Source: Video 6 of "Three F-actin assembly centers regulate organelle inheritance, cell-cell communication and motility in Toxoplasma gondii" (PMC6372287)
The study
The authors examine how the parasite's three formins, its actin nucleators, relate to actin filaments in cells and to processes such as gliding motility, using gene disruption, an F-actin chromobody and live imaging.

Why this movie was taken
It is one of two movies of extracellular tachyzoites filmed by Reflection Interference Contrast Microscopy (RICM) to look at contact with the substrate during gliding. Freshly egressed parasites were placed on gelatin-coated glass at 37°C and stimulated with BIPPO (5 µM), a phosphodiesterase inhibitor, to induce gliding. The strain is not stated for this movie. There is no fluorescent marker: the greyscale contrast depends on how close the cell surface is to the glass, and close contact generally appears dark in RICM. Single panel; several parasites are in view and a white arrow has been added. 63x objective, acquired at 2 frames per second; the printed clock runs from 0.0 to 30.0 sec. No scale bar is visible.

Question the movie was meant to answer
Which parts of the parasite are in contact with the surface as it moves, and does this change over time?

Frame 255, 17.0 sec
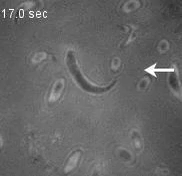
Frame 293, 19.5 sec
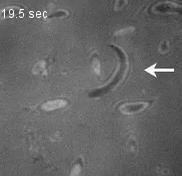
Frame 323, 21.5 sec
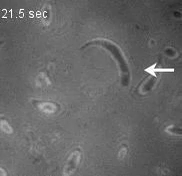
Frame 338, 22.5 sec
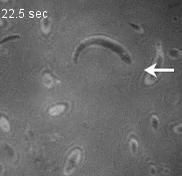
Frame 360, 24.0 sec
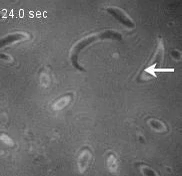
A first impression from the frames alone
The front end sets gaps in close contact that stay on the glass while the body slides over them. Seen: the pale stretch left by the apical lift at 18.0 s lies just behind the reattached tip at 18.5 s, near mid-body by 19.5 s and toward the rear by about 21 s, at almost one place on the glass. The gap from the 21.0 s lift moves back similarly by 24.0 s. In the accepted model, engaged adhesins are carried rearward relative to the cell and stay still relative to the substrate. Inference: contact is decided at the front and inherited by the body, so later parts of the body do not readily make new close contact where the front missed. Uneven gelatin, or a bend wave moving backward at the cell's own speed, could look the same.

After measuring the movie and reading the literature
Some contact gaps stay put, then fade
In one circling Toxoplasma parasite, two of six brief lifts of the front end were followed by a gap in surface contact that stayed near one place on the glass for one to two seconds while the body slid over it, but other lifts left little or no gap and none was shown to pass unbroken to the rear.

A gliding Toxoplasma is thought to hold adhesins still on the substrate and draw its body over them. The first reader proposed that the front end therefore sets gaps in contact that remain on the glass, and that the body behind does not readily fill them.

The tests that would settle the cause cannot be run on this movie: a gelatin height map, labelled adhesin, or faster imaging. There is one circling cell and 61 distinct images. What can be tested is whether gaps follow the glass or the cell, and whether they persist.

Gaps staying near one place on the glass are seen after 2 of 6 front lifts. After 18.0 s the gap moves back over the cell 1.05 px for each px of advance; after 21.0 s 0.82, on three points. Including the lift images gives 0.86 and 0.72, the second distinguishable from exactly fixed. The 8.0 s lift leaves no gap, 11.0 s a weak one that does not fit, 28.5 s a weak one in two images, and 29.5 s is too late to judge. Over the whole movie the contact pattern fits the glass better than the cell in 40 of 55 image pairs, but in only 16 of 25 without hand-set endpoints, and two stretches do not support it. Nearly fixed is as far as this goes.

Persistence is the weaker half. The 21.0 s gap is dark by 23.5 s, about 40 px back along a 72 px body. The pale zone at 24-26 s is more likely a separate feature that travels with the cell, as one did at 5.5-7.5 s, although it overlaps the old place until 25.0 s. The 18.0 s gap lasts longer than I first reported: weak paleness remains to about 21 s, no longer distinct from its surroundings. This one case partly favours the reader.

Video 7 shows helical gliding. A patch stays on the glass while the tip touches down ahead, and the span between then darkens at some point at 5 of 5 touchdowns, though at only 10 of 16 points measured. Bodies can thus come close to the glass where the front had not touched; whether they adhere or merely sink is untested.

The paper calls the circular glider's signal continuous and does not mention gaps. Front-to-rear adhesion sites in circling sporozoites are already described by the same method. What is left is a modest observation from one Toxoplasma cell, at variance with the paper's wording.

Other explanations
1. Uneven gelatin. The needed test, a height map or smooth glass, cannot be run. For: a pit would be glass-fixed, and the 18.0 s site stays somewhat pale until about 21.0 s in raw grey level (0.88, against 0.73 at 21.5 s); no earlier lap covers that site. Against: the 21.0 s site is dark at 23.5 s, and glass about 4 px away was mostly dark one lap earlier (0.82, 0.92, then 0.70); static contrast at both sites is 1.00 with field SD 0.014. About 15%.
2. Bend wave at cell speed. Paleness against excess curvature r = -0.08; curvature at the gaps within 1 SD. A height wave without in-plane bending cannot be tested. About 10%.
3. Passive settling: a lifted span comes down behind the tip with delay. Would give glass-fixed gaps that fade, without adhesins. Not separable here; about 40% as the cause of closing.
4. Compression, fixed camera pattern or hand-set endpoints. Background noise correlates 0.12-0.19 between images; static division leaves 0.44 against 0.18. Automatic-endpoint pairs keep the mean difference (0.27) but only 16 of 25 are positive, so endpoint bias is not fully excluded. About 10% as main cause.
5. Two features joined by eye at 24 s: likely (about 75%), since the zone is cell-fixed over five images; overlap with the old place to 25.0 s leaves doubt.

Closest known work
Nearest: PMC12583564 (opened, passages read). RICM of circling Plasmodium sporozoites: adhesion sites form at the front, move to the rear and come apart; several can coexist; cites Münter 2009. Same method, circular gliding and front-to-rear order. Left as new: Toxoplasma, gaps rather than sites, a glass-against-cell coordinate test, and gap fading, all from one cell.
PMC11631758 (opened, passages): gliding parasites form a stationary adhesive patch, citing Pavlou 2020. Same principle, modelled.
PMC5242020 (opened, passages): cites discrete attachment sites not evenly translocated; no Toxoplasma RICM found there.
PMC12884444, PMC3406075 (opened, passages): cite rapidly turned over or cyclic sporozoite adhesions.
PMC6372287, the source (opened, passages).
Münter 2009 and Pavlou 2020 were not opened and could contain the same result.

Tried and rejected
A polar kymograph around a fixed centre failed because the circle drifts. Automatic endpoints lost the tip at gaps and lifts and were set by hand. A first shift scan gave invalid values and crashed; it was rerun with a bounded shift. My earlier statement that the 18.0 s gap had closed by 20.5 s depended on subtracting each image's body median, which includes the gap; without that it lasts to about 21 s, weakly, so it was narrowed. My earlier statement that Video 7 spans darken at four sites used one point per site and left out site 2, whose point did not darken (1.42, 1.13, 1.11, 1.10); several points per site now give 10 of 16. The Video 7 area table was noisy. Lap comparison is weak because the path shifts.

